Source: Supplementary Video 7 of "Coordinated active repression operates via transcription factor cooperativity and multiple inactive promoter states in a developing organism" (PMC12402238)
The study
The authors film transcription live in early Drosophila embryos and use mathematical modelling to study how Snail, a transcription factor known to act as a repressor, affects the activity of its target genes, including snail itself.

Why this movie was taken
It is one of four films of reporter transgenes driven by versions of the snail distal enhancer (intact, some or most Snail binding sites mutated, or a core fragment). This one, labelled snaDistalCore>24xMS2-y, carries only the core fragment, which has no Snail sites. Red is His2Av-mRFP (histone, marks nuclei/chromatin). Green is MCP-GFP, which binds MS2 loops in the reporter RNA; active transcription sites appear as bright nuclear spots. Single panel, ventral side of the embryo around the presumptive midline, nuclear cycle 14, starting at mitosis. Stacks of 30 planes, 0.5 µm apart, were taken every 3.86 s; the display is probably a projection (not stated). The printed clock, apparently min:s, runs 00:00 to 58:24; about half the frames are repeats. No scale bar.

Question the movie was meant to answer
When, where and how steadily is this reporter transcribed in individual nuclei during nuclear cycle 14?

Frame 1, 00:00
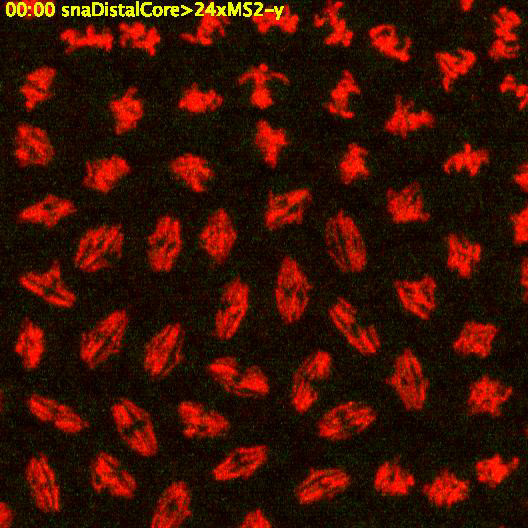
The embryo is a syncytium: its nuclei share one cytoplasm beneath the surface and divide nearly in step. This is the division that opens nuclear cycle 14, the long interphase in which membranes normally enclose each nucleus and zygotic transcription rises sharply. On the ventral side, known work shows that Dorsal and Twist activate snail in the future mesoderm, and Snail protein can then bind its own enhancers. The reporter here carries only the core of the distal enhancer, without Snail sites, so its activity should reflect activator input without direct Snail binding to this fragment. Nascent RNA loops recruit MCP-GFP, making each active locus a spot whose brightness tracks the polymerases engaged on the gene.

The nuclei are now in mitosis, and His2Av marks condensed chromosomes. Division is sweeping across the embryo as a wave: many chromosome sets in the central and lower-left part of the field are stretched along the spindle with trailing arms, as in anaphase, and a few have parted into two masses, while those toward the edges are still compact, irregular clusters, probably at prometaphase or metaphase. No MCP-GFP spots stand out above the faint background, as expected when condensed chromosomes shut down transcription, so the reporter starts from essentially zero.

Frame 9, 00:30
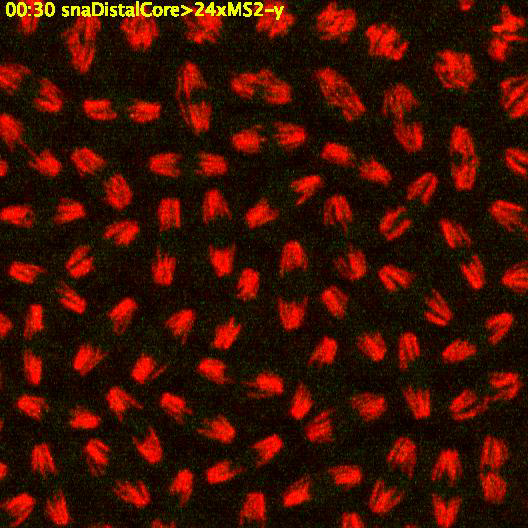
Anaphase has swept across most of the syncytium, so nearly every chromosome set has become two sister sets, each of which should carry a replicated copy of the reporter. In the region that led the wave, the sisters are now well apart, with arms trailing toward each other from the compact leading edges, as expected when spindle microtubules pull on kinetochores and drag the arms behind. Many sets that were still compact at 00:00 have stretched and parted within 30 s, while those at the upper edge are only now elongating, and a few remain clustered. This order extends the wave seen earlier. In other work, such waves reflect Cdk1 activity spreading through the shared cytoplasm, with APC/C triggering the cohesin cleavage that frees the sisters; neither is visible here.

No MCP-GFP spots have appeared. The reporter remains undetectable on this condensed chromatin, and the nuclei have yet to re-form before transcription can be expected.

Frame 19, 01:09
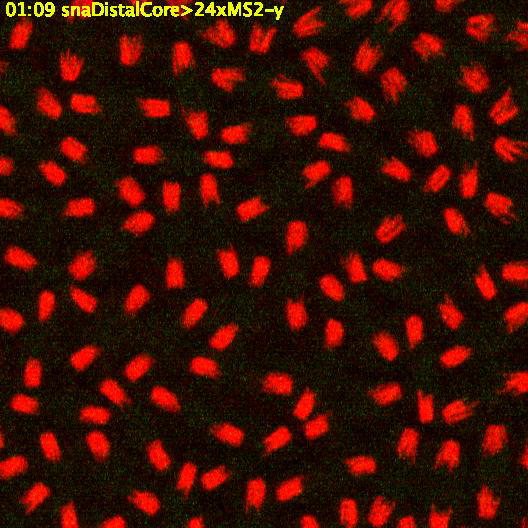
Nearly all nuclei have now finished segregating their chromosomes and are passing from late anaphase toward telophase. The sister sets in the region that led the wave have drawn in their trailing arms and packed into short, dense, evenly bright His2Av rods. Sisters also kept moving apart after they had parted, with some pairs widening their gap by about half, which fits spindle elongation (anaphase B) pushing the poles away from each other. That spacing, together with the compacting of the arms, probably keeps chromatin clear of the midzone so that each daughter can re-form a single nucleus.

The last sets, near the upper edge, went from compact clusters to separated sisters within about 30 s. Frayed arms persist there and along the right edge, so the order of the wave carries through into mitotic exit.

MCP-GFP remains faint and diffuse, with no spots. The chromatin is still tightly condensed, so the reporter's silence here says nothing yet about its enhancer.

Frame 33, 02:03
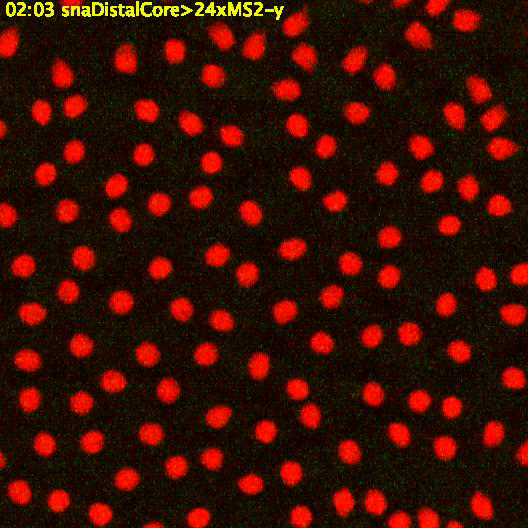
The daughter chromosome sets are going through telophase and becoming single, compact nuclei. The dense His2Av rods have shortened along the spindle axis and lost their last frayed arms. Most of this rounding took only about 30 s, starting in the central and lower-left nuclei that led the division and reaching the upper and right edges last, where some nuclei are still oval or tapered. Mitotic exit therefore keeps the order in which anaphase began.

Falling Cdk1 activity and returning phosphatase activity probably drive this, releasing chromosomes from the spindle while crosslinking proteins such as BAF and the re-forming envelope gather them into one mass. The envelope is unlabelled, so its closure cannot be timed here.

The nuclei are rounded but have not yet swollen, and their chromatin remains dense. No MCP-GFP spots have appeared: polymerases probably still need accessible chromatin and re-imported activators, then time to transcribe the MS2 repeats, before the reporter can be seen.

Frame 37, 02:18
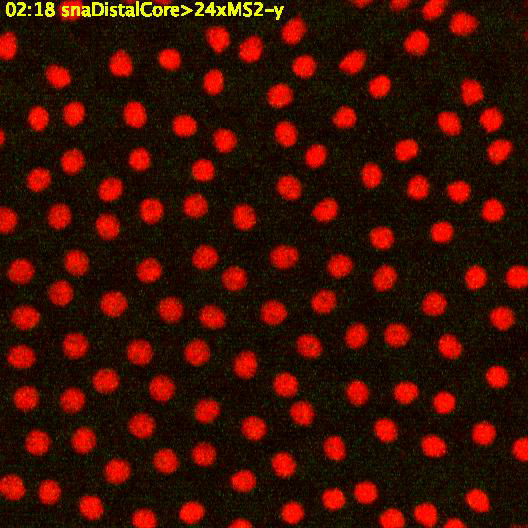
The daughter nuclei are starting to re-expand as they enter interphase 14. In the central and lower-left nuclei, the first to finish dividing, the His2Av mass has become slightly wider, dimmer and grainier over these 15 s, as expected when the same histone spreads through a larger volume. Nuclear import and chromatin decondensation probably drive this swelling. Nuclei near the upper and right edges stay smaller and denser, and a few are still oval, so the mitotic wave now sets the order of decondensation too.

The nuclei are also moving together, many by about half a nuclear diameter. The shift differs across the field: upper nuclei move obliquely toward the middle, while lower ones move mostly sideways. A simple shift of the whole embryo would not explain that. In other work, collective nuclear flows follow mitotic waves, carried by the cortex and cytoskeleton, and this is probably similar.

No MCP-GFP spots stand out, even in the leading nuclei, so reporter transcription is not yet detectable.

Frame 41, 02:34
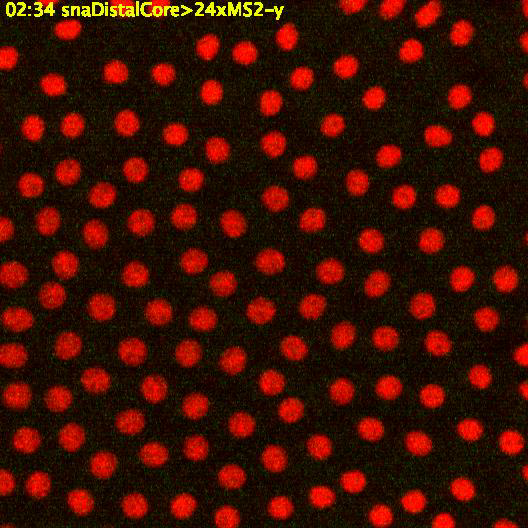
Nuclear re-expansion has now reached the nuclei that divided later. Those toward the right, compact or still slightly oval at 02:18, are a little wider, rounder and less densely filled with His2Av, while the central and lower-left nuclei have become dimmer and grainier still. The nuclei along the upper and right edges remain brightest and smallest, so the mitotic order persists about 16 s on. Chromatin is probably unpacking as nuclear import resumes.

The collective flow has quickened slightly: a typical nucleus moves about half its diameter in 16 s, and the fastest about 0.7 of a diameter. Nearly all nuclei share a sideways drift, which whole-embryo movement could partly explain, but upper nuclei also move inward and those near the lower edge now move inward from the opposite side. That convergence, about 4% across the field, points to movement within the cortex, perhaps cytoplasmic or actomyosin flow, neither of which is labelled.

MCP-GFP still forms no distinct spots, even in the most expanded nuclei, so the reporter has not visibly restarted.

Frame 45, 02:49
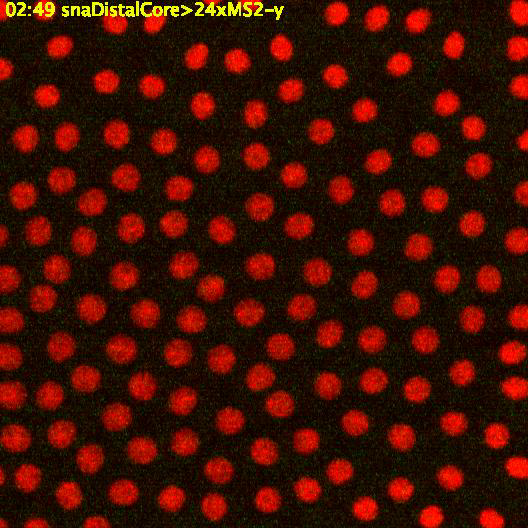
The syncytial layer is drawing together as its nuclei expand. Nuclei near the upper edge move inward while those near the lower edge move inward from the opposite side, so the layer closes by about 4–5% in that direction in 15 s. Along the other axis the nuclei share a drift of about half a diameter, slightly faster at the right than at the left, and closure is only about 1%. The contraction is therefore strongly directional, which whole-embryo drift alone cannot produce, and this strengthens the case for movement within the cortex. In other work, the nuclei of the syncytial embryo move collectively after anaphase, in the pattern of the mitotic wave [PMC3813724]. This is probably such a displacement, driven by the cytoskeleton or cytoplasm; whether it carries nuclei away from or back to their earlier positions cannot yet be told.

His2Av continues to dilute as chromatin unpacks. The right-hand nuclei have become dimmer and grainier, approaching the central ones, while denser, sometimes oval nuclei at the far right edge still lag.

MCP-GFP still shows no distinct spots, even in the leading nuclei, so expansion precedes detectable reporter transcription.

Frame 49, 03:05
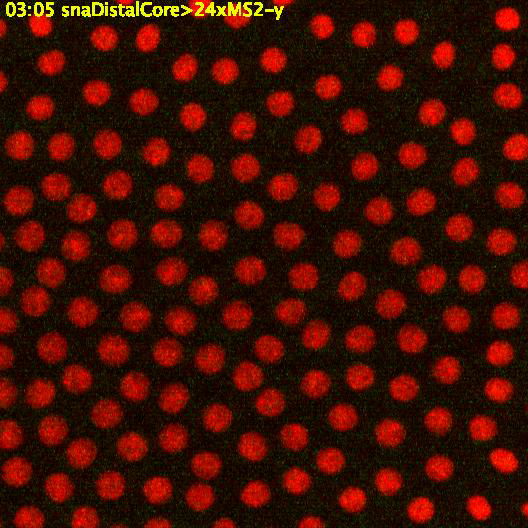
The syncytial nuclei keep converging and swelling together, so the recovery from mitosis has not yet finished. Upper nuclei still move inward while lower ones approach from the opposite side, closing the layer by another 4–5% in 16 s at a nearly constant pace. Along the other axis the closure is smaller, about 2%, with nuclei at the right now drifting nearly twice as far as those at the left. This sustained motion fits a continuing cortical or cytoplasmic flow, not a brief jolt, although its driving force is unlabelled.

The late dividers are catching up. Nuclei in the upper right have become a little wider and grainier as His2Av spreads through a larger volume, while dense nuclei persist at the upper-right and lower-right margins, some of the lower ones still oval.

MCP-GFP still forms no distinct, lasting spots. Even the leading nuclei, interphase-like for about 45 s, show no detectable reporter transcription; activator re-import, polymerase loading and transcription of the MS2 repeats probably still lie ahead.

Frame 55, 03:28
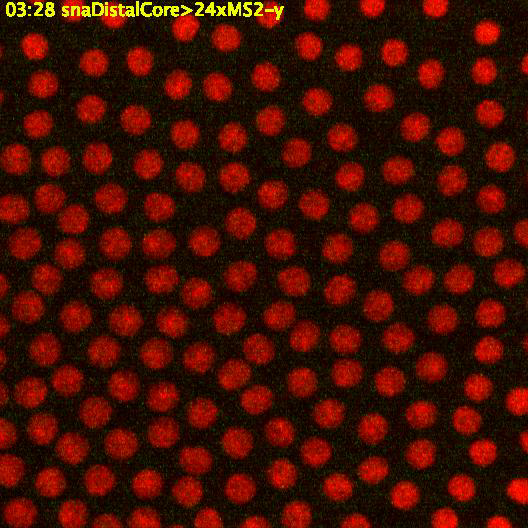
The syncytial layer is still contracting and the last-dividing nuclei are now re-expanding, so the cortical flow and mitotic recovery continue side by side. Upper nuclei move inward by up to about one nuclear diameter and lower ones come toward them, closing the layer by roughly 6–7% in 23 s, close to its earlier rate. Closure along the other axis is only about 2%. This persistence still favours a sustained flow of cortex and cytoplasm, with any slowing in the last few seconds too slight to call.

The clearest nuclear change is at the lower right, where nuclei that were dense and oval at 03:05 have rounded up. Upper-right nuclei are now wider and grainier in His2Av, probably as nuclear import inflates the envelope and chromatin unpacks. Central nuclei change little, while denser nuclei drifting in at the right margin extend the old mitotic order.

No lasting MCP-GFP spot has appeared, even in the leading nuclei, more than a minute after they began expanding.

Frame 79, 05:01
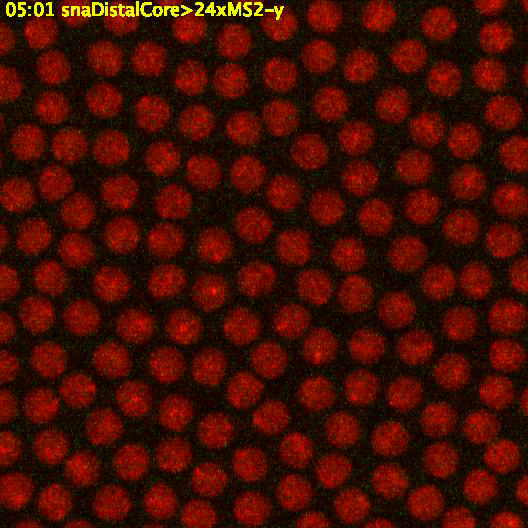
The syncytial layer has reversed its flow, and the nuclei are now spreading apart. Inward drift slowed and turned around at about 03:50–04:10, after the layer had closed by nearly a quarter since 02:03 in its direction of strongest contraction. By 05:01 it has re-opened by about 8%: upper nuclei retreat outward, most of the lower ones move the opposite way, and those at the right are carried back toward their own edge. The convergence was therefore a transient compression, and the cortex is probably now relaxing, although a reversed cytoplasmic flow would look similar.

The late dividers have nearly caught up. Lower-right nuclei have widened by roughly a quarter, against about a sixth for central ones, and their His2Av has dimmed to near the central level, so import and decondensation have largely erased the mitotic order.

Small bright foci now stand out in several central nuclei, and at least two persist for about a minute. They are dominated by His2Av, so they are probably compact heterochromatin. A weak MCP-GFP contribution cannot be excluded, but no unambiguous reporter transcription is visible yet.

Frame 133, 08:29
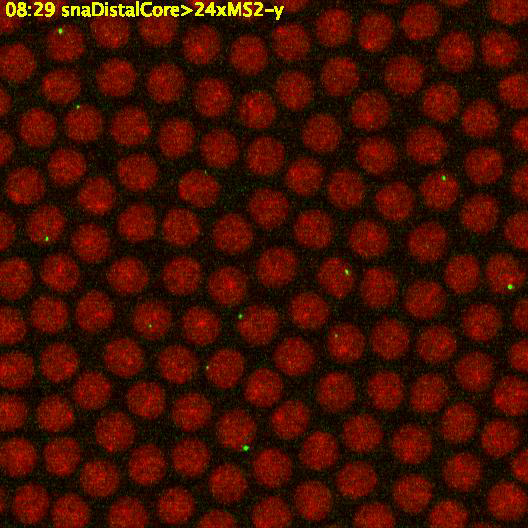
The core enhancer has begun to drive transcription, but nuclei respond one at a time. One MCP-GFP spot near the lower centre is clear by about 05:17, brightens several-fold over the next half minute and persists; about four or five nuclei are active by 06:41 and about a dozen, roughly a tenth of the nuclei, by 08:29. Activator binding and promoter firing are therefore probably probabilistic at each locus. The activity needs no direct Snail binding to this fragment.

Active nuclei are scattered among silent neighbours, and one near the late-dividing right edge is among the first to fire, so mitotic order alone does not set onset. The earliest locus stays bright, presumably through repeated polymerase loading, whereas an upper-left one flickers near the detection limit. Each active nucleus shows one spot, which suggests a single transgene copy with unresolved sisters.

Meanwhile the nuclei have swollen slightly and the cortical flow has nearly stopped. The His2Av foci seen at 05:01 did not generally become MCP-GFP spots, supporting heterochromatin.

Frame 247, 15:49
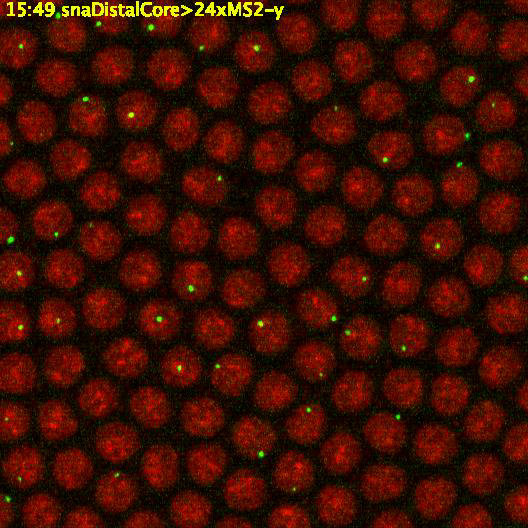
The core enhancer is recruiting nuclei progressively. Loci with visible nascent MS2 RNA rise from about a dozen at 08:29 to roughly forty, near a third of the nuclei, with little net gain around 10–12 min and a faster rise afterwards. Many MCP-GFP spots are also brighter, so more polymerases are probably engaged per gene, perhaps because nuclear Twist and other activator inputs are increasing.

Individual loci are not uniformly steady. The early lower-centre locus remains active throughout, whereas one right of centre is strong until about 11 min, fades nearly to background at 12:05 and recovers by 14:40. Its neighbour brightens from barely visible to strong by 12:05, then weakens. Such fluctuations fit promoter bursting and need no Snail binding to this fragment.

Active and silent nuclei still intermix, although the lower-right corner stays largely silent; lower activator input or chance could explain this. From about 12 min His2Av becomes blotchier, while the diffuse MCP-GFP that fills each nucleus keeps the same width. The nuclei have therefore stopped swelling and their chromatin is reorganizing inside them, probably as heterochromatin consolidates during this long interphase.

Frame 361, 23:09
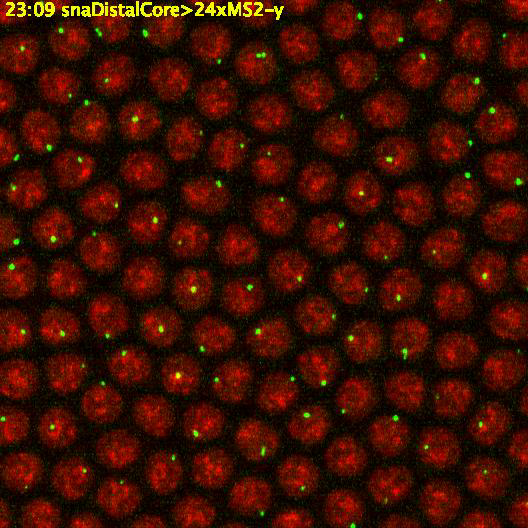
The core enhancer continues to recruit silent nuclei: MCP-GFP marks about 80 loci at 23:09, roughly two-thirds of the nuclei, double the number at 15:49, with gains spread across the interval. Activator input is probably now high enough for most loci to pass from a slow, probabilistic activation step into a sustained state. In the left-central region, three loci that were silent at 15:49 switched on by about 19:30–20:40 and were still active at 23:09, while two nearby nuclei stayed silent throughout.

Activity still fluctuates after onset. One locus there was clear at 17–18 min, lost by 19:33 and returned by 21:52; another faded at about 20:42, then recovered. Promoter bursting could explain both without Snail binding to this fragment.

Several nuclei in the lower-right corner now transcribe too, so that region was late rather than excluded. A few spots have become close doublets, probably replicated sister loci resolving, which supports my earlier reading of one transgene copy per nucleus.

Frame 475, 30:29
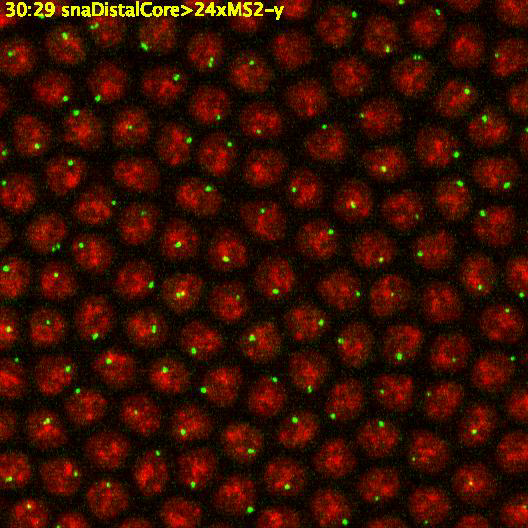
The core enhancer is approaching full recruitment: MCP-GFP now marks roughly 100 loci, just over 80% of the nuclei, against two-thirds at 23:09. Net gain has slowed from about 40 loci in the preceding interval to about 20, as expected when few silent nuclei remain. Two silent nuclei in the left-central region still switched on late: one between about 24:30 and 26:45, the other faint at 26:45 and clear by 28:02. Nuclei on the right also joined, while a few silent ones remain among active neighbours.

Most loci already active stay on, probably through repeated polymerase loading, with no general decline. One central locus nevertheless was lost by 25:36 and returned between 28:02 and 29:20, so promoter pauses persist. Another spot alternated between single and double, and both halves were bright at 29:20 and 30:29. Sister loci are therefore probably both transcribing while moving apart and back together, which supports my earlier reading of the doublets.

His2Av has meanwhile drawn into a blotchy mass about a quarter narrower than at 15:49, while the diffuse MCP-GFP keeps its full nuclear width. Chromatin is therefore probably consolidating away from part of the nucleus, and many spots that seem to lie at the edge of the His2Av mass sit in the paler, His2Av-poor space.

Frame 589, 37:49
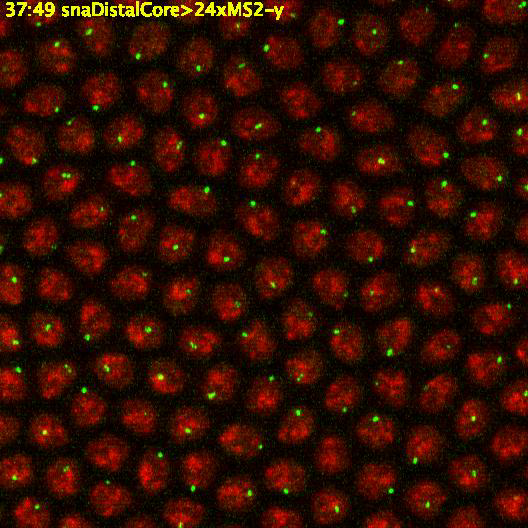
The core enhancer is settling toward a plateau: late recruits still slightly outnumber losses, so about 110 loci, nearly 90% of nuclei, show nascent MS2 RNA at 37:49, against just over 80% at 30:29. A few nuclei that were silent at 30:29 are now transcribing above and left of centre, while one lower-left nucleus stays silent throughout.

At the left, two adjacent loci were clear until about 32 min, faded over the next two minutes, and had no clear MCP-GFP spot from about 34:30 to 37:49. A pause lasting minutes suggests a slow promoter state beyond brief bursts, but because neighbours fell silent together, local activator loss or movement of both nuclei beyond the imaged depth could contribute. Most lower-left loci kept firing, which argues against general shutdown. Resolved doublets recur, probably from sister loci transcribing together.

The His2Av mass has become more oval or irregular in many nuclei, whereas the diffuse MCP-GFP outline has narrowed by only about 4%. Chromatin consolidation probably accounts for much of this, with cytoskeletal forces during cellularization perhaps deforming the nuclei too; the membranes are unlabelled.

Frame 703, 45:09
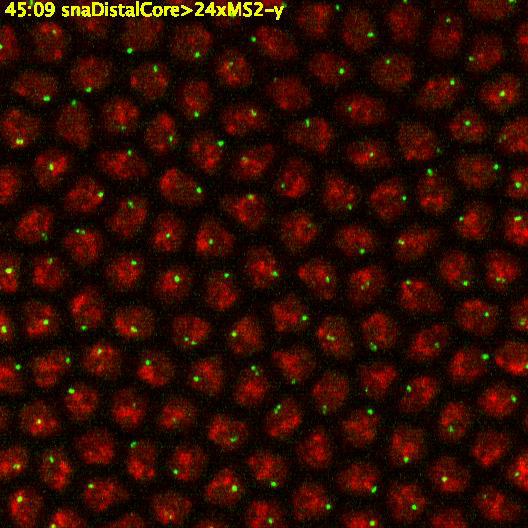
The core enhancer holds its plateau: about 110 loci, close to 90% of nuclei, still show nascent MS2 RNA, so losses and gains now balance, with no clear field-wide shutdown 45 minutes into the cycle. The average spot has dimmed by roughly 15% since 30 min, but the diffuse nuclear MCP-GFP has fallen by a similar amount, so bleaching or depth could explain it as well as lighter polymerase loading.

At the left, the loci that were dim or missing at 37:49 have MCP-GFP spots again, the adjacent pair reappearing together within about half a minute. One of them returned as an intermittent, faint signal and became clearer by 45:09. This favours a reversible slow promoter state, or loci moving back within the imaged depth, over lasting loss of activators.

Elsewhere a lower-left locus was bright until about 39 min, dropped to about a third by 41:10, and then recovered partly and unevenly, while its neighbour held a lower output throughout. Loci therefore probably differ in polymerase loading rate as well as in being on or off. The silent lower-left nucleus has not fired, though adjacent nuclei remained active. Perhaps its locus has not passed the early activation step.

One doublet merged by 42:43 and split again by 45:09, consistent with mobile sister loci. The nuclei drift slowly together by about half a diameter without visible invagination.

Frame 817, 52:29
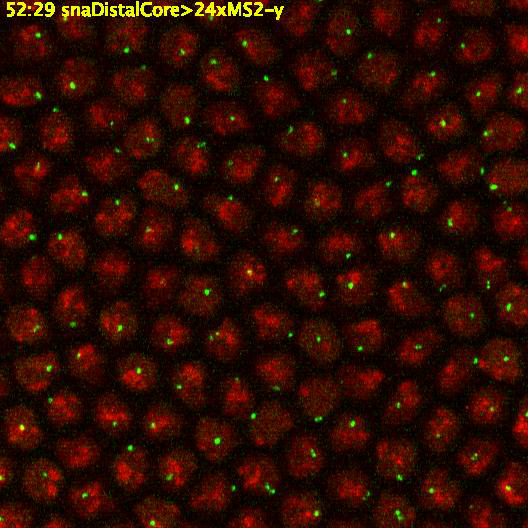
The core enhancer keeps its plateau: MCP-GFP still marks most nuclei, at roughly the earlier fraction, so activator input remains sufficient 52 minutes into the cycle, with no field-wide shutdown. Individual loci still switch. Three neighbouring left-central nuclei lost output: one locus was faint throughout and gone by 52:29, the next disappeared between 50:03 and 51:12, and the third weakened. Their clustering could mean local activator loss, but two also have dimmer His2Av, so movement out of the imaged depth may contribute. Nearby, a barely visible locus recovered by 47:36 and stayed on, while another was bright throughout. The silent lower-left nucleus still has not fired, as expected if some loci never pass the first activation step.

Nuclei now differ more in shape. Several, including one near the left from 48:53, have become broader and smoother, with more diffuse His2Av and MCP-GFP haze, yet most of these still transcribe. Elongated nuclei may be shortening or changing depth. All nuclei drift about half a diameter sideways, but no furrow is visible.

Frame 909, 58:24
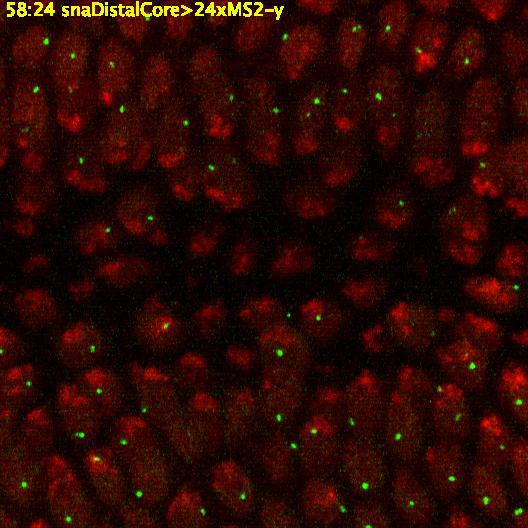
Gastrulation has begun: the ventral cells are folding inward to form the furrow that internalizes the mesoderm. Tissue starts closing on the midline by about 52:45, at first only 1–2% per 30 s, and reaches about 3% per 30 s after 54:50, with almost no change along the midline. By 54:33 some midline nuclei look flattened, and between 55:27 and 56:21 a sparse band opens and keeps widening as midline nuclei dim and leave the imaged depth. In other work, apical actomyosin constriction drives this folding, downstream of Twist and Snail; neither it nor the membranes are labelled.

Nuclei on both flanks now appear long, with dense His2Av clusters facing the midline and MCP-GFP spots mostly in the paler remainder. Their cells are probably tilting apex-first toward the furrow, exposing an apical heterochromatin cap and deeper euchromatin (Rabl-like polarity). The broad, smooth nuclei at 52:29 were therefore more likely early changes in depth than shortening.

Many flank loci still transcribe brightly, so the core enhancer remains active as the tissue bends. Even the long-silent lower-left nucleus shows a weak, flickering spot from about 53:25 to 55:40, so its locus was apparently competent but very late, or its weak output has come into view. Spots lost at the midline probably reflect sinking, and cannot show shutdown there.

